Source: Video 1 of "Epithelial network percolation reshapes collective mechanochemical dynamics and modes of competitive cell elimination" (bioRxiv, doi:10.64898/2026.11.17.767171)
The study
The authors mix control MDCK (dog kidney) epithelial cells with MDCK cells given DNA damage, and film ERK signalling and cell behaviour in the shared monolayer. Damaged cells were treated with mitomycin C (MMC) for 1 h and washed; controls received DMSO and were washed. Reseeding after washout is Day 0.

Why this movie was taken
It compares cultures on Day 2 with different proportions of damaged cells. Four panels, left to right: DMSO cells alone, then DMSO–MMC co-cultures seeded at 50:1, 10:1 and 1:1. The cells carry a nuclear ERK FRET biosensor (EKAREV-NLS), so the coloured spots are nuclei. Hue gives the FRET/CFP ratio, a readout of ERK activity; brightness gives FRET-channel intensity. No colour bar appears in the frames seen. MMC-treated cells are magenta (the methods describe Lifeact–mCherry, an F-actin label, for marking one population). The printed clock runs from 0 to 490 min; 50 frames, so about 10 min apart. No scale bar is visible.

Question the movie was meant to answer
How does ERK activity in the monolayer vary over space and time at each mixing ratio?

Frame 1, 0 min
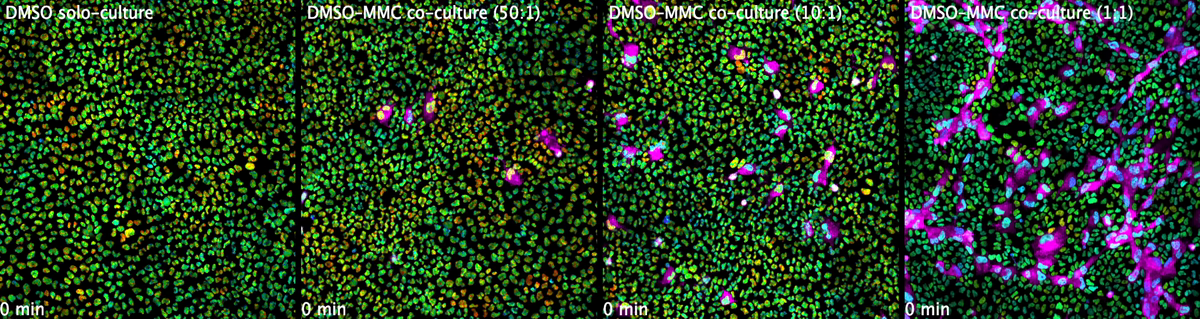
The system is a confluent MDCK sheet in which each nucleus reports its own ERK activity through EKAREV-NLS. In MDCK and other epithelia, ERK fires in pulses that can pass between neighbours: an active cell sheds EGFR ligands and contracts, and the ligand and the stretch activate the next cell. Mitomycin C crosslinks DNA, blocks replication and usually arrests cells that keep growing in size. Raising the damaged fraction therefore tests whether such cells alter ERK signalling in healthy neighbours.

At this starting point, DMSO cells alone show a patchy mosaic, with small groups of higher-ratio nuclei among moderate ones (assuming the usual scale, warm for high ERK). The 50:1 sheet looks similar. At 10:1, the isolated damaged cells have nuclei with roughly twice the area of their neighbours', consistent with arrest without division. Many of these nuclei read low, though mCherry overlap could bias their ratio, while a few adjacent DMSO nuclei read high. Small, compact, intensely labelled bodies may be dying or extruding cells. At 1:1, damaged cells join into strands and clusters between densely packed DMSO islands, and the ratio is lower across the sheet. One frame cannot show whether the high-ratio patches are travelling waves.

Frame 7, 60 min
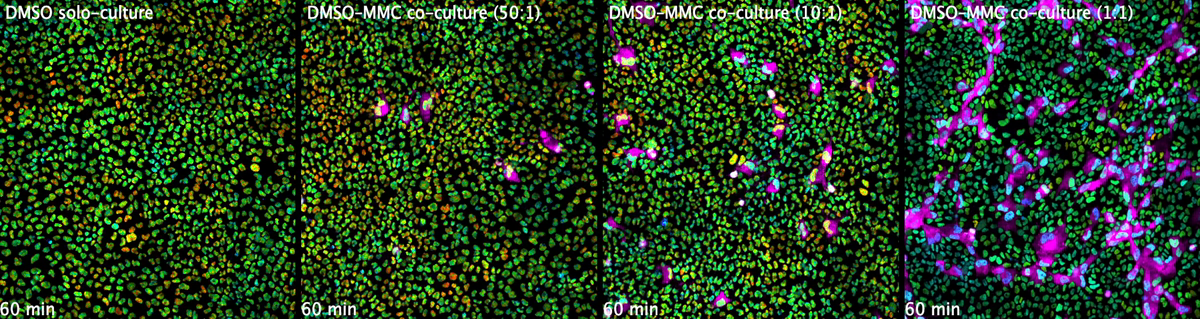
Control cells are firing ERK in transient, local bursts that neighbours share, so the starting mosaic was a snapshot of a changing pattern. In DMSO cells alone, an early high-ratio group fades within about 20-30 min. Another patch of dozens of nuclei lights up near 40 min, shifts or broadens by 50 min, and is largely gone by 60 min. This fits ligand- and stretch-coupled pulses, though 10 min sampling leaves their direction uncertain. Some individual nuclei stay low throughout, so cells probably differ in responsiveness.

The 50:1 sheet also pulses, with a broad active area that strengthens around 10-20 and 50 min. At 10:1, several enlarged damaged-cell nuclei move from low to higher ratio, so their earlier low readings were not a fixed state; they probably can still activate ERK. At 1:1, no comparable patch crosses the DMSO islands and most nuclei stay low, while damaged strands hold their positions. Dense packing or altered ligand or mechanical coupling could explain this.

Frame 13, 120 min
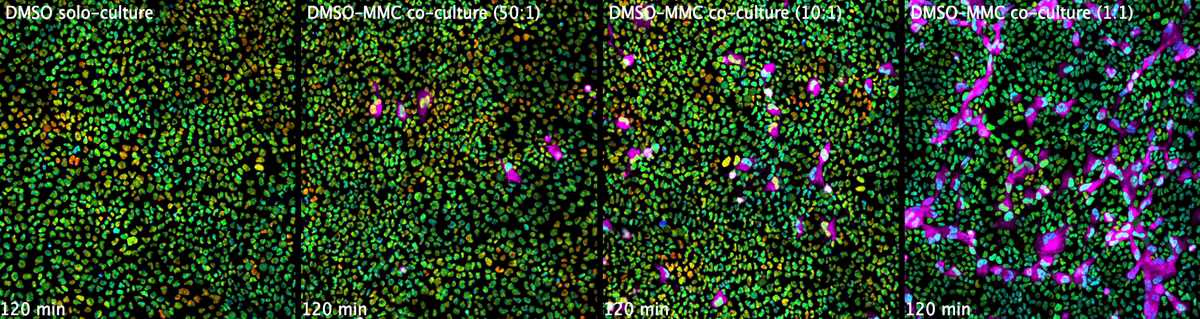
An ERK pulse now travels through the DMSO cells at 10:1, and it starts around a dying damaged cell. That cell's large nucleus collapses into a compact body at 80 min, probably by death. A few cells touching it are active at 90 min, those two to four cell diameters away fire at 100, and a broad patch reaching more than five diameters is active at 110, mostly to one side. By 120 min this patch is fading while cells several diameters further in become active. The ordered outward spread supports neighbour-to-neighbour relay, probably through EGFR ligands and stretch. Apoptotic cells start such waves in human colonic epithelium [PMC9499537], so the dying cell is a good candidate trigger here. It is not proven: some nearby cells had already pulsed at 50-60 min, and DMSO cells alone ignite a strong local patch at 100-120 min. A 50:1 group also fires near 90 min.

Other damaged cells at 10:1 switch individually. One at the sheet's side falls from high to low by 90 min and recovers by 120, while another rises only from 100 min, so they retain dynamic ERK.

At 1:1, only a few cells near the central damaged clusters brighten, and the DMSO islands still show no broad wave.

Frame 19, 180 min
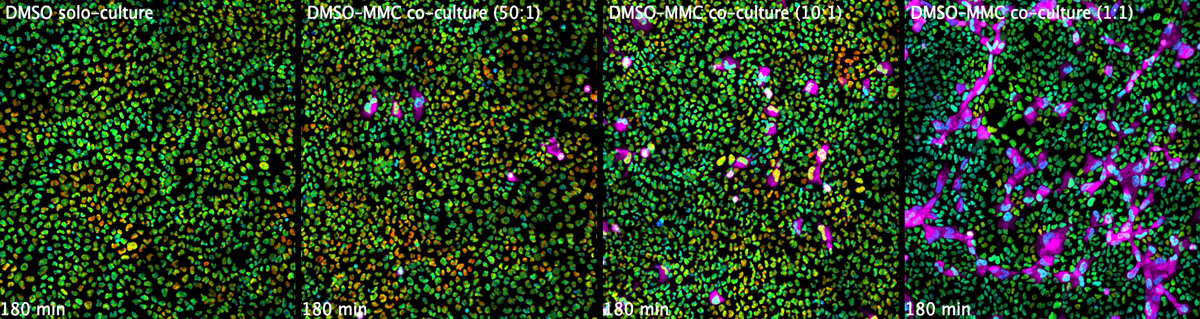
In the co-cultures, ERK pulses now involve damaged cells and their DMSO neighbours together. At 10:1, DMSO cells touching one large damaged cell fire at 130-140 min and fade by about 160. The damaged cell stays active longer, then drops low by 170. A broader pulse enters from one corner of this sheet at 160, moves inward to engulf a faintly labelled cell at 170-180, and continues past it by 190. Lower down, neighbours brighten from about 160 and two previously low damaged nuclei switch on at 170-180. Damaged cells therefore take part in pulses, possibly as both senders and receivers; the frames do not show who starts.

At 50:1, one damaged cell collapses into a compact body by 140 min, probably dying. The DMSO cells touching it switch on at 130-140, as it shrinks, and a broad patch extending many cells around it peaks at 160-170. Dying cells start ERK waves in other epithelia [PMC9499537], but an active area was already spreading across this sheet. DMSO cells alone keep producing shifting patches, so pulsing needs no damaged neighbour.

At 1:1, ERK stays low and falls further in islands along one side.

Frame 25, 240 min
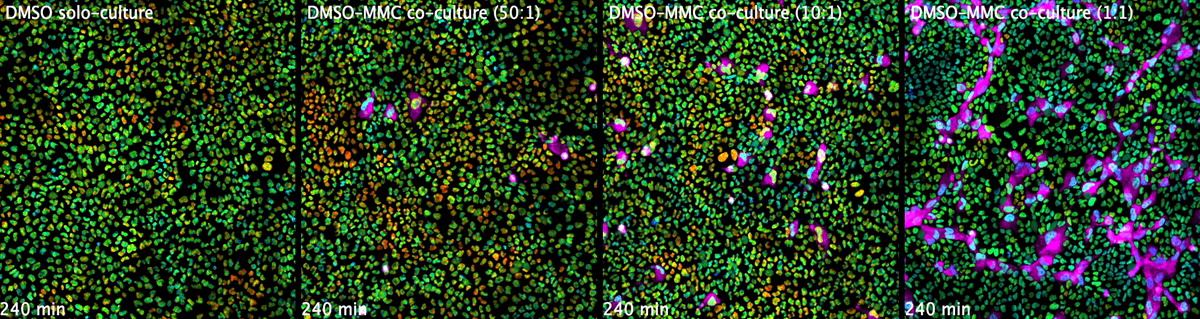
Damaged cells at 10:1 are firing repeated ERK pulses out of step with each other. In a column of separate damaged cells, one nucleus is high at 180 min while the next is low. By 190-200 they have swapped, and both are high at 230-240. The second one thus pulses twice about 40 min apart. Elsewhere, one damaged nucleus drops by 200 and stays low. DNA damage therefore leaves the ERK pathway excitable, with local ligand, stretch and recovery time probably setting when each cell fires.

The nearby DMSO patch fades from about 200 as activity appears in cells farther along, and a second active area builds on the opposite side at 220-240. A few enlarged nuclei without obvious mCherry stay high for the hour, so sustained ERK also occurs; similar ones in DMSO alone suggest MMC is not required.

DMSO cells alone light a broad patch at 220-230 that fades by 240, as 50:1 cells ignite a new one. At 1:1, the islands still show no broad wave.

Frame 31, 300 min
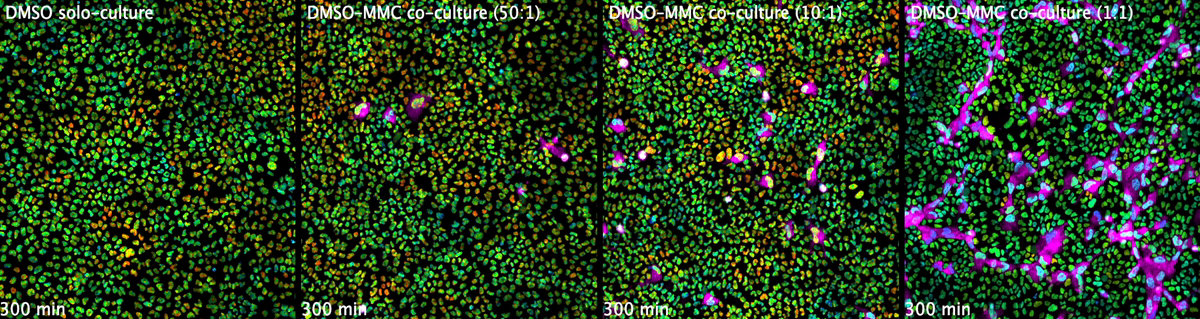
At 50:1, damaged cells are probably receiving an ERK pulse from healthy neighbours. A broad DMSO patch is already active at 240 min while the damaged cell at its edge reads low. That cell's enlarged nucleus turns on by 250 and declines gradually through 300. The next damaged cell shows a weaker, later rise at about 260-280, then falls. This order favours relay into the damaged cells, probably through EGFR ligand or stretch, although independent firing remains possible. The DMSO patch shrinks after 250 to a small lingering group, while cells at its far side brighten again around 280-290.

At 10:1, a DMSO group far from the earlier active area builds from 250-260 and peaks near 270-280. As it fades, activity appears deeper in the sheet by 300, again consistent with relay. DMSO cells alone sustain a local group from about 260.

At 1:1, the ratio rises modestly across most of the sheet by 300 min, at different times in different islands, so ERK there is low but not fixed; no broad pulse of the kind seen at lower damaged fractions crosses it.

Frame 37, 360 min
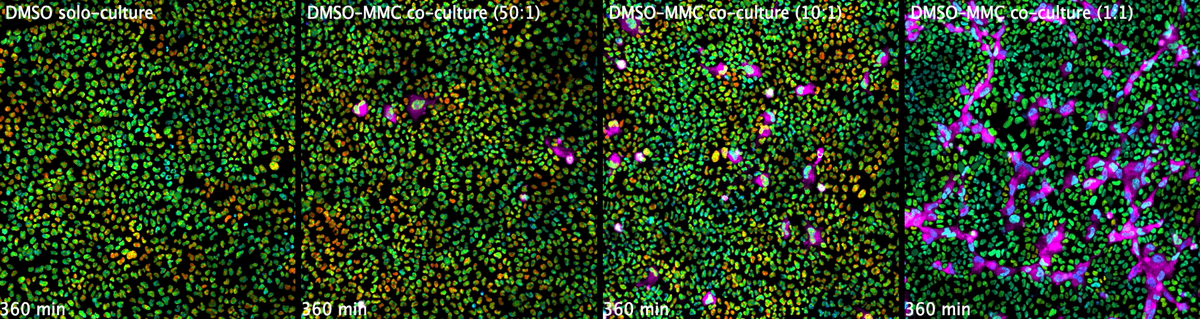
At 50:1, DMSO cells launch one of the clearest ERK pulses so far. A compact group several cell diameters from the largest damaged cell ignites by 320 min and peaks as a broad patch at 330-340. It then disperses, with activity remaining farther from that damaged cell by 360. This sequence again fits ligand- and stretch-coupled relay. The damaged cell is near the origin, but the first responders do not clearly touch it, so its role as trigger is unproven.

At 10:1, one damaged nucleus in the central pair rises at 310-320, drops at 330-340 and rises again at 350-360, another cycle of 40-50 min. Nearby, one partner of an elongated damaged pair shrinks and its nucleus condenses by 350-360, probably dying; a few touching cells are active, but no coherent ring of active neighbours follows yet. Farther off, another DMSO group becomes active.

DMSO cells alone keep making shifting patches. At 1:1, ERK slips back from its 300 min level by 350-360, to about or slightly above where the movie began, without a broad pulse; the islands therefore fluctuate slowly at low activity rather than declining steadily.

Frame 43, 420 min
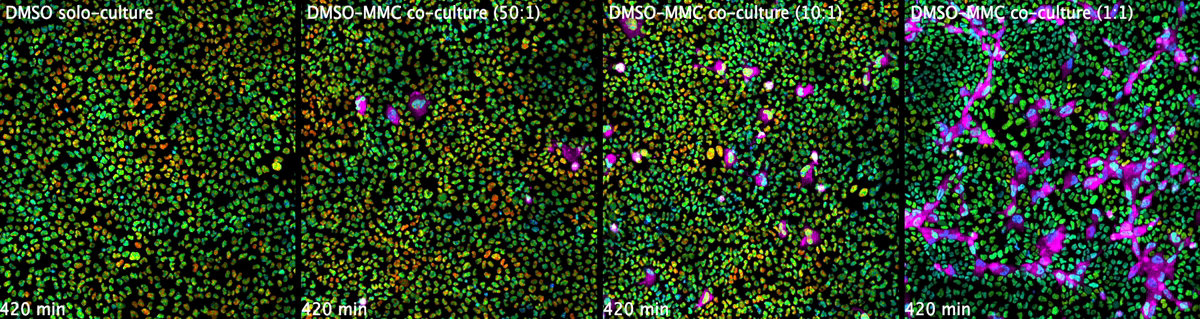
At 10:1, ERK sweeps through the DMSO cells in a broad pulse that damaged cells appear to join late. Activity already present on one side at 360 min expands by 380, peaks around two damaged cells at 390, shifts across the sheet at 400 and is nearly gone by 420. One of those damaged nuclei is low at 370, rises clearly only at 400 and stays high after its neighbours fade. This favours relay into the damaged cell, probably by EGFR ligand or stretch, with slower shut-off there. Another damaged cell nearby shrinks and condenses by 410-420, probably dying, after the pulse has peaked, so its collapse cannot have started it.

At 50:1, a patch ignites beside the largest damaged cell at 370, then activity extends away from it through 400. That cell's own nucleus falls low by 420. DMSO cells alone fire separate small clusters at 400 and 410-420, so focal ignition needs no damaged cell. The 1:1 islands remain low and wave-free.

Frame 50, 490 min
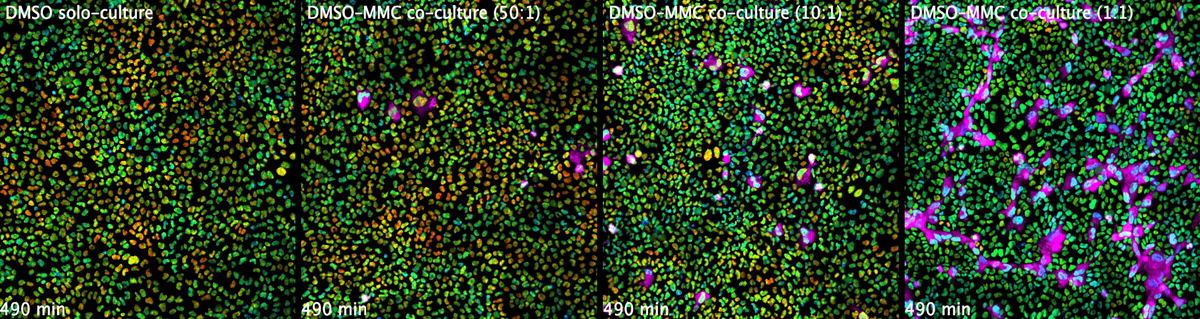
Damaged cells at 10:1 end the movie still pulsing ERK, and two that sit apart now fire together. Both nuclei are high at 420 min, low at 430-440, high again at 450-460 and low by 480. In between, DMSO cells start a local pulse beside another damaged cell at 430. It reaches cells touching the first of the pair at 440 and surrounds both by 450, when both switch on. The passing pulse, through shared ligand or stretch, probably aligned them, with damaged cells joining together with their neighbours or within about 10 min. A third damaged cell collapses and breaks into compact bodies at 480-490, probably by apoptosis; no active ring forms around it yet, though the movie ends too soon to exclude one.

At 50:1, the largest damaged cell recovers at 430, as DMSO cells a few diameters away are already rising, and the patch broadens at 440; order therefore does not mark it as sender or receiver. DMSO cells alone also light a patch from about 450, so damage is not needed for pulsing. At 1:1, one upper island brightens moderately over dozens of nuclei from 430 and stays up for about 40 min, but no broad wave crosses the sheet; a high damaged fraction coincides with quiet ERK, by a mechanism this movie leaves open.

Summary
MDCK cells in these sheets share ERK activity as local pulses that ignite in small groups, broaden and fade within about 20-40 min. In other work, shed EGFR ligands and contraction-driven stretch pass ERK activation between neighbours, and the ordered handovers here fit that relay. DMSO cells alone pulse throughout (near 40, 100-120, 220-230 and 400-420 min), so pulsing needs no damaged neighbours. At 50:1, the sheet stays similarly active, with strong patches near 240, 330-340 and 380 min. At 10:1, pulses spread through DMSO cells at 100-120, 160-190 and 380-410 min. Enlarged damaged cells there switch ERK on and off with their immediate DMSO neighbours or about 10 min after them. Several damaged cells collapse, probably dying. Around two of them (10:1 at 80 min, 50:1 at 140 min), touching DMSO cells switch on at about the time of collapse or 10 min later and activity then extends outward; three later collapses show no such spread. At 1:1, damaged cells form lasting strands and clusters among DMSO islands, whose ERK stays low and only drifts slowly, peaking modestly near 300 and after 430 min.

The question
The movie answers this partly. Pulsatile, patchy ERK activity occurs in DMSO cells alone and at 50:1 and 10:1, with no loss at 50:1. The 10:1 sheet still pulses but contains about twice as many low-ratio nuclear areas for most of the movie. At 1:1, ERK is low and comparatively uniform in time, with modest regional rises but no broad wave. The dependence on ratio is therefore clear at its extremes but uncertain between them. The share of high-ratio nuclei also roughly doubles or more from start to end in the first three sheets, and 1:1 drifts slightly the same way; biology or imaging could cause that. Each ratio is one field without a colour bar, mCherry may bias damaged-cell ratios, and 10 min sampling blurs wave direction. Neither the cause of the low ERK nor who starts most waves is shown.

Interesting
1. Damaged cells at 10:1 pulse repeatedly, typically 50-80 min apart (median 60 min in nine cells), and on average join their neighbours' pulses with a 0-10 min lag. They seem to be followers as much as independent oscillators. Confidence is moderate, from few cells and coarse sampling. Track single cells every 1-2 min, with EGFR or metalloprotease inhibition.

2. Damaged cells at 1:1 join into strands enclosing DMSO islands, where ERK stays low. The strands could block relay or sink the signal. Crowding is a weaker explanation: island cells are only about 10-15% denser than DMSO cells alone, and local density tracks the ratio weakly. In the study's later 1:1 movie, large active areas appear as strands thin out, which favours an effect of the strands. Pattern the two populations at fixed density, and activate ERK optogenetically in an island to test spread.

3. ERK activity spreads outward from two dying damaged cells, as from apoptotic cells in human colonic epithelium [PMC9499537]. At 50:1 the touching cells activate as early as the collapse itself, so ERK could help expel the cell rather than only respond to its death. Confidence is low to moderate, because similar pulses arise without deaths. Image a caspase reporter with ERK every 1-2 min, and block EGFR.

